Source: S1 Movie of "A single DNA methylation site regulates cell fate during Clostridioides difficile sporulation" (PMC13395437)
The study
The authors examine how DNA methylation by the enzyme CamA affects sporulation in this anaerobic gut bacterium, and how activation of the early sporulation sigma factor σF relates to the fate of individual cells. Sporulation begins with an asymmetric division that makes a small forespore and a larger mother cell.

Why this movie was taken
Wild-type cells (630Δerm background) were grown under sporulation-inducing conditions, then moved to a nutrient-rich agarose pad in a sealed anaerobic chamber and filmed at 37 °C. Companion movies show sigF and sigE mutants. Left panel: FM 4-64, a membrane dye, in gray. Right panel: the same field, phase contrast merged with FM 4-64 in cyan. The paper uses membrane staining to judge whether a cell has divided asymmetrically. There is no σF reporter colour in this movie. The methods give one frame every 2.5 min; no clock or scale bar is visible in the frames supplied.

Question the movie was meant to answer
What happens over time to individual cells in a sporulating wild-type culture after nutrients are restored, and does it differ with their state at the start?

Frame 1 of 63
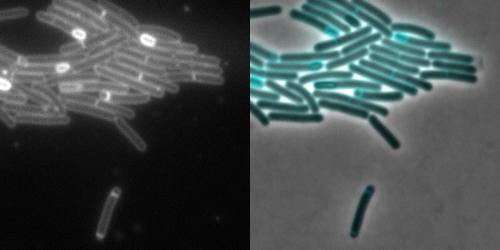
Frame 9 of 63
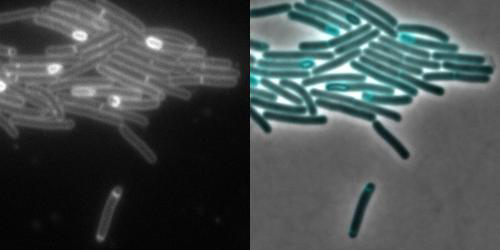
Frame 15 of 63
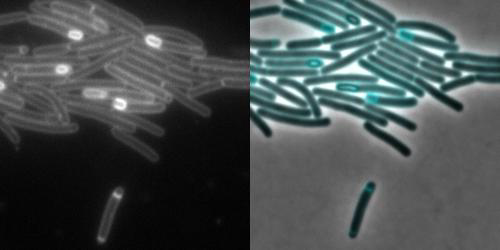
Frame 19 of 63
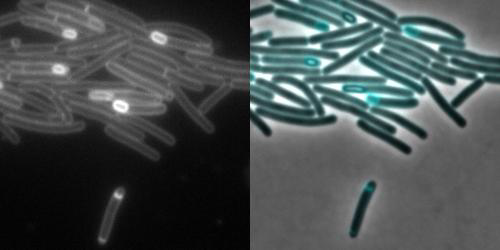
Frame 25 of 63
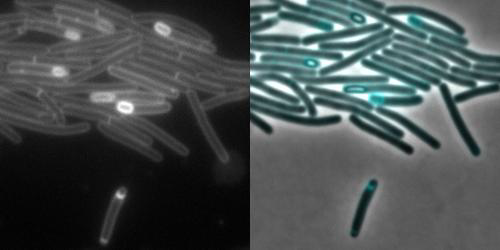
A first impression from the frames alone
A rod that does not elongate still builds a near-midcell septum late. Seen: the rod holds a constant length and keeps strong FM 4-64 staining while its neighbours double. It shows paired membrane spots near one pole at about 100 min, of which one persists. At about 125-137 min, spots on opposite flanks near midcell merge into a nearly continuous band. It still does not lengthen or separate. Established: in rods, septation usually follows elongation and chromosome segregation. Inference: septation may be uncoupled from growth here, or a cell that had started the sporulation programme may have abandoned a polar attempt for a medial division. That would be a possible intermediate fate not captured by the simple split between growing and committed cells.

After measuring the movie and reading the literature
Non-growing rod gains sudden mid-cell membrane mark
In a culture returned to nutrients, one rod without a visible spore compartment stayed the same length for over two hours and then, within about five minutes, gained two bright membrane spots facing each other at its middle, but the movie cannot show that they are a real dividing wall.

What would settle this could not be run: there is no FtsZ, cell-wall, DNA or sigma-F marker and no z-stack. The claim rests on one rod in one movie.

The rod lies beside two spore-forming mother cells and stays the same while the colony grows around it. Its fitted length is 72.0 px at the start and 73.3 px in frame 54, within about 2%, and mostly holds without a length prior. It keeps its membrane stain and shows no forespore.

In frame 50 its middle looks like the rest of its envelope. In frame 51 (125 min) a bright spot appears on one flank at mid-cell, and in frame 52 a matching one on the other. Both lie at about 0.48 of the length, slightly inside the envelope, and travel with the cell while neighbours' septa slide past. Noise or an overlapping septum is unlikely.

Two parts of the first report fail. The polar spot did not arise at 100 min: it is visible in frames 1-7 and 21-27 and persists beside the mid-cell mark. Its brief partner slides along the flank, so is probably not a septal pair. A polar attempt given up for a medial one has no support. The spots also do not progressively merge: centre signal is flat over frames 52-55, and the later bridged look coincides with one lobe fading as the rod leaves focus.

One growing neighbour gives a comparison. Its septum took about five frames to mature and filled the cell width. The rod's mark was at full strength on each flank within one frame and never filled. It is also brighter relative to the envelope, roughly 2.3-3x against 1.7x, though the backgrounds were measured differently. Phase contrast shows no constriction by frame 55. Fate after about frame 59 is unknown.

No clear repeat was found in four other movies. In the second wild-type movie one tracked arrested, forespore-less rod has a faint near-medial mark throughout and gains a blob at frame 49 that wanders across the cell. That speaks for non-septal membrane bodies in arrested cells.

My reading, inferred, is membrane gathering at a medial site in an arrested cell (about 45%). A membrane blob (25%), a true growth-independent septum (15%) and debris (10%) remain live. The source figure shows this rod unlabelled and the passages read do not discuss it. The nearest other paper opened, on aborted sporulation in B. subtilis, concerns polar division and regrowth. This is a modest lead.

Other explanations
1. Non-septal membrane blob or fold in a dying or arrested cell, about 25%. For: the S2 arrested rod gains an abrupt blob at frame 49 that shifts laterally from +3 to -3 and brightens from 112 to 166; bright, instant onset in S1. Against: two co-axial lobes at mid-cell.
2. External membrane debris or dye aggregates on both flanks, about 10%. For: bright debris lies near the right pole from about frame 38. Against: lobes lie inside the rails, are paired, and first appear far from the debris.
3. True medial septum uncoupled from growth (first reader), about 15%. For: mid-cell position, two flanks. Against: kinetics, no filling, no separation. The rod starts at 72 px, so it may already have been long enough to divide; it could be a delayed division.
4. Abandoned polar septum followed by a medial one, about 3%. Against: the polar spot is there from frame 1, comes and goes, persists beside the mid-cell mark, and never spans the cell.
5. Overlying neighbour or focus change, about 2%. Against: overall sharpness is 0.084 in both frames 50 and 51, and the mark tracks the rod. The paper chose best-focused planes per channel, so a small plane change is not excluded. No near-duplicate frames.

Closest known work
PMC13395437 (opened in passages, source; nearest): same movie and fate question; classifies cells by asymmetric division and sigma-F. Left over: this one unlabelled rod.
PMC5104909 (opened in passages; nearest other paper): B. subtilis cells abort sporulation after asymmetric division, make dwarf cells and can regrow. Same: leaving an unfinished programme. Differs: division is polar and cells resume growth; here no polar septum is shown and there is no growth.
PMC12140426 (opened in passages): C. difficile anaerobic time-lapse with FM4-64 septa. Same method and stain; differs in using mid-log cells and reporting elongation and chaining.
PMC10693644 (not opened, search opening only): separate C. difficile division machinery for sporulation and growth; background.
PMC7532143 (not opened, search opening only): membranous structures extruded rapidly by dying B. subtilis; a lead for rival 1.
What is left as new: a single sudden bilateral mid-cell mark in one non-growing rod, of unproven nature.

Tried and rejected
Focus jump, frame duplication and neighbour overlap as sources of the mark. Length prior as the cause of constant length. Panel offset: grey and merged panels drift apart by up to 11 px vertically, so phase was sampled after registration. Automatic length tracking of a vegetative cell collapsed and was discarded. A first lone-cell length was cut by the crop edge and redone. The mark-ranking list was dominated by spores and envelopes and did not isolate vegetative septa. S2 fits failed in frames 1, 5 and 59, among possibly others, and those were ignored. Not done: cell-by-cell scoring of all non-growing rods, more than one septum control, S4, S7 and S8.

